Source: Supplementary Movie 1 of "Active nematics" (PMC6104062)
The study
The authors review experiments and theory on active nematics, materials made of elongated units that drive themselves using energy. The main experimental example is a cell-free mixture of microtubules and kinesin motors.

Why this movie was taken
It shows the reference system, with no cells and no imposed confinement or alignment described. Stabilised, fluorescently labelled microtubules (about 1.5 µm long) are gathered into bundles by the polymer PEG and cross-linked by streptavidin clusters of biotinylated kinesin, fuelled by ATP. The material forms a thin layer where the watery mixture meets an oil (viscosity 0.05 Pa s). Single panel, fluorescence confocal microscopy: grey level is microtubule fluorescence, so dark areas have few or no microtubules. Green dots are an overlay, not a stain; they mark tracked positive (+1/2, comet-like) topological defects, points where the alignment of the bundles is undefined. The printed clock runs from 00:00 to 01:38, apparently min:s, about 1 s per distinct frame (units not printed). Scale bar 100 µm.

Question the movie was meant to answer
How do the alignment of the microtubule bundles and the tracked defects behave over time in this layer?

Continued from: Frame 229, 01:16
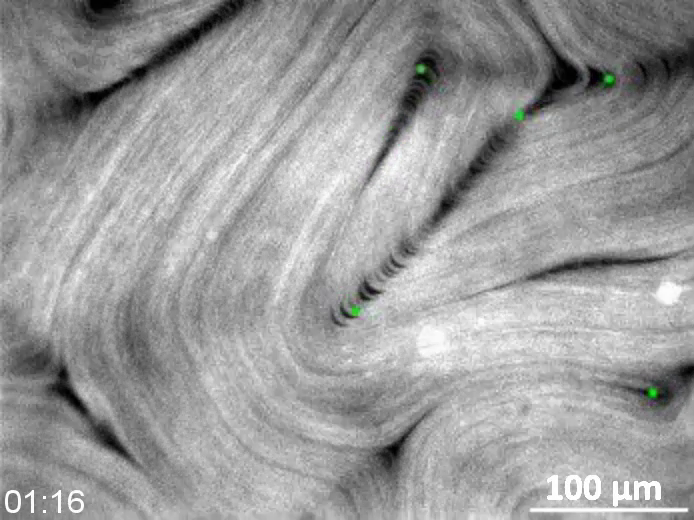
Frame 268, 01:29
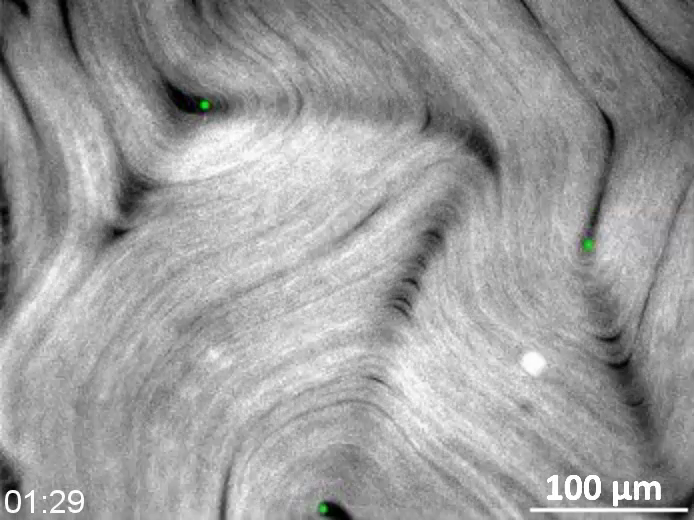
Active extension now buckles the long right-hand bundles into a wave and tears it at its bends. The two opposing hairpin comets first run out of the field, the lower one after about 170 µm, and their seams fuse and straighten. The split upper head widens from about 61 to 117 µm by 01:20, then its markers go in turn, the left by 01:21 and the right by 01:22. Its left branch heals, so annihilation is likely there; the right branch stays a bent seam, and its -1/2 void persists at least to 01:26. Near the right edge, another comet loses its marker by 01:24 as its void flattens into a smooth crescent.

Nearly straight bundles arch, and by 01:26 they form a crest and a trough about 110 µm apart, probably set by active stress against bending stiffness. By 01:29 the crest dims and opens an 88 µm unmarked ladder. A comet from above drives about 140 µm toward the trough, where rungs open ahead of it.

Another comet sweeps about 250 µm along a curved path by the lower edge and exits. Markers rise briefly from five to six, fall to two, then return to three, all newcomers.

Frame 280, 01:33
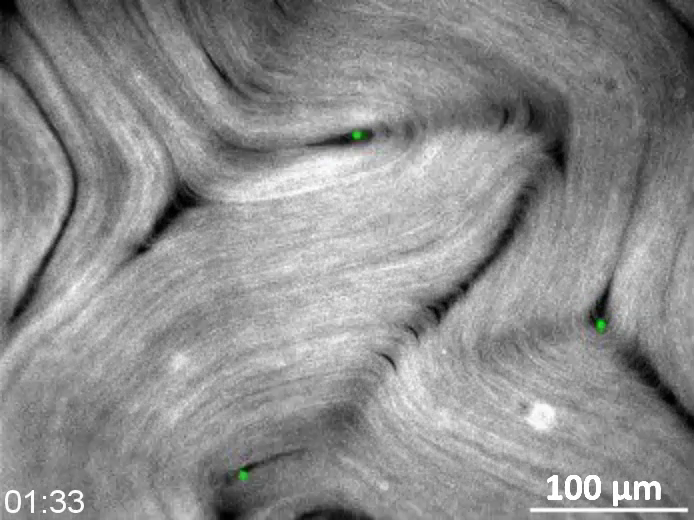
Active extension now lengthens the central tear from about 88 to 145 µm. Most of the growth is at its upper end, where separate rungs merge into a nearly continuous crack beside a triangular corner. Cross-links are probably giving way one bundle at a time. Still no +1/2 is marked there, so pair creation remains unconfirmed.

The upper comet travels about 100 µm at a steady pace toward that corner while bundles close its crack into a seam. The corner shifts the same way, so their gap shrinks only from about 185 to 130 µm. The comet's distance from the -1/2 void behind grows from about 70 to 115 µm, and that void fuses with its smaller dark neighbour.

The right-hand comet slows while covering about 50 µm; a nearby speck moves about 35 µm downward, so flow probably contributes. The rungs ahead drift outward, and a dim bend forms beside its head, perhaps the next tear.

The lower comet advances about 55 µm. All three markers persist, a brief lull in turnover.

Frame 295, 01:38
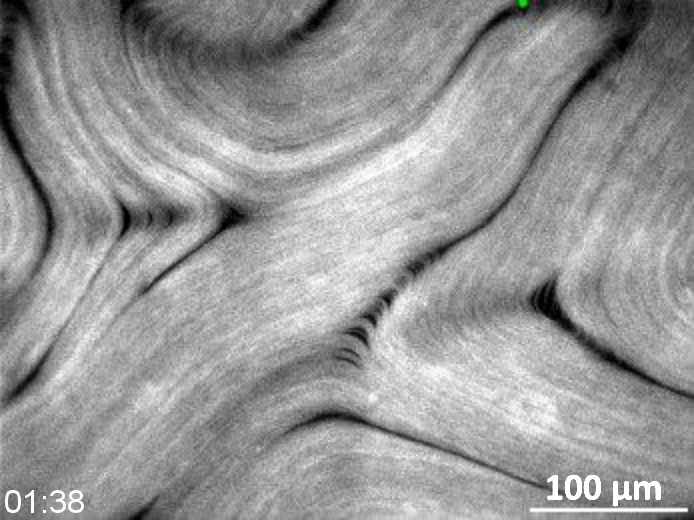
Active extension lengthens the central tear to about 275 µm as its upper crack joins the triangular corner. The crack's middle narrows into a smooth seam while new rungs keep opening at the lower end, so tearing and healing run along one line. That end still lacks a marker, leaving pair creation unconfirmed.

The upper comet runs about 135 µm to the field edge. The corner retreats ahead of it, but their gap still shrinks from about 130 to 75 µm; any annihilation would lie out of view.

The right-hand head loses its marker by 01:34, yet its strand-crossed void persists, shifts about 40 µm toward the dim bend and joins the crack beyond. Its charge is now ambiguous. At left, the band between two stacked chevrons dims, then tears into a ladder: kink first again.

Markers fall from three to one, with one exit and one loss, while unmarked tears multiply. The layer ends without settling: aligned domains persist only locally as bending, tearing and rejoining continue.

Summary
Kinesin clusters use ATP to slide antiparallel microtubules apart, and PEG holds the microtubules in bundles. In earlier work, this extension makes aligned bundles buckle and creates paired +1/2 and -1/2 defects. Here motors and sliding are not resolved, but the layer repeatedly follows that cycle. A sharp bend tears into a ladder of gaps, and a +1/2 appears at 00:13. Overbent comet heads probably split from 00:21 and 00:25, and their ends are pulled apart by 00:29. Folds gain comets from 00:42, and one right-hand kink line fails at several sites (00:51–00:58), then heals as defects probably annihilate (00:58–01:02). Further heads probably split at 00:46–00:51, 01:02–01:03 and 01:14–01:16. Several seams straighten by 01:10, yet long bundles buckle into a wave by 01:26. They tear by 01:29, and that tear reaches about 275 µm by 01:38. Bundles rejoin behind many comets, so the layer keeps flowing without settling into uniform alignment.

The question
The movie answers it partly. Alignment is strong locally but never lasting or field-wide: bundles bend, tear, rejoin and bend again (00:00, 00:29, 00:51, 01:03, 01:38). The +1/2 defects generally travel head-first, often leaving a closing crack, while flow also carries both defect types. Creation is clearest at 00:13–00:15, 00:21–00:29, 00:42–00:45 and 00:51–00:55; probable annihilation is best seen at 00:58–01:02. Marked defects range from one to twelve, but entries, exits, dropouts, marker jumps and unmarked tears prevent reliable rates or a test of steady state. The -1/2 defects are untracked, and the unprinted clock units leave speeds uncertain.

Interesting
First, bends dim and split into ladders before a +1/2 is marked (00:39–00:42, 00:46–00:48). Cross-links may fail bundle by bundle as microtubules thin out. I am fairly sure of the sequence, less of the cause, since tilt or delayed detection could contribute. Labelling kinesin, imaging in depth and varying PEG would test this.

Second, blunt +1/2 heads repeatedly appear to swell and split into two +1/2 defects around a new -1/2 (00:21–00:25, 00:25–00:29, 00:46–00:51, 01:02–01:03, 01:14–01:16). Excessive bending may make a head unstable. Confidence is moderate, because charges were judged by shape. Automated tracking of both charges across ATP concentrations could find a critical curvature.

Third, a new tear began where a fold crossed two nearly healed central seams (00:36–00:41). Healing may leave weakly cross-linked scars. Confidence is low: bending could have reached them by chance, and the tear soon ran on into bundles without a visible seam. Following many healed seams against matched intact bundles, or cutting bundles with a laser and watching where they retear, would test this.

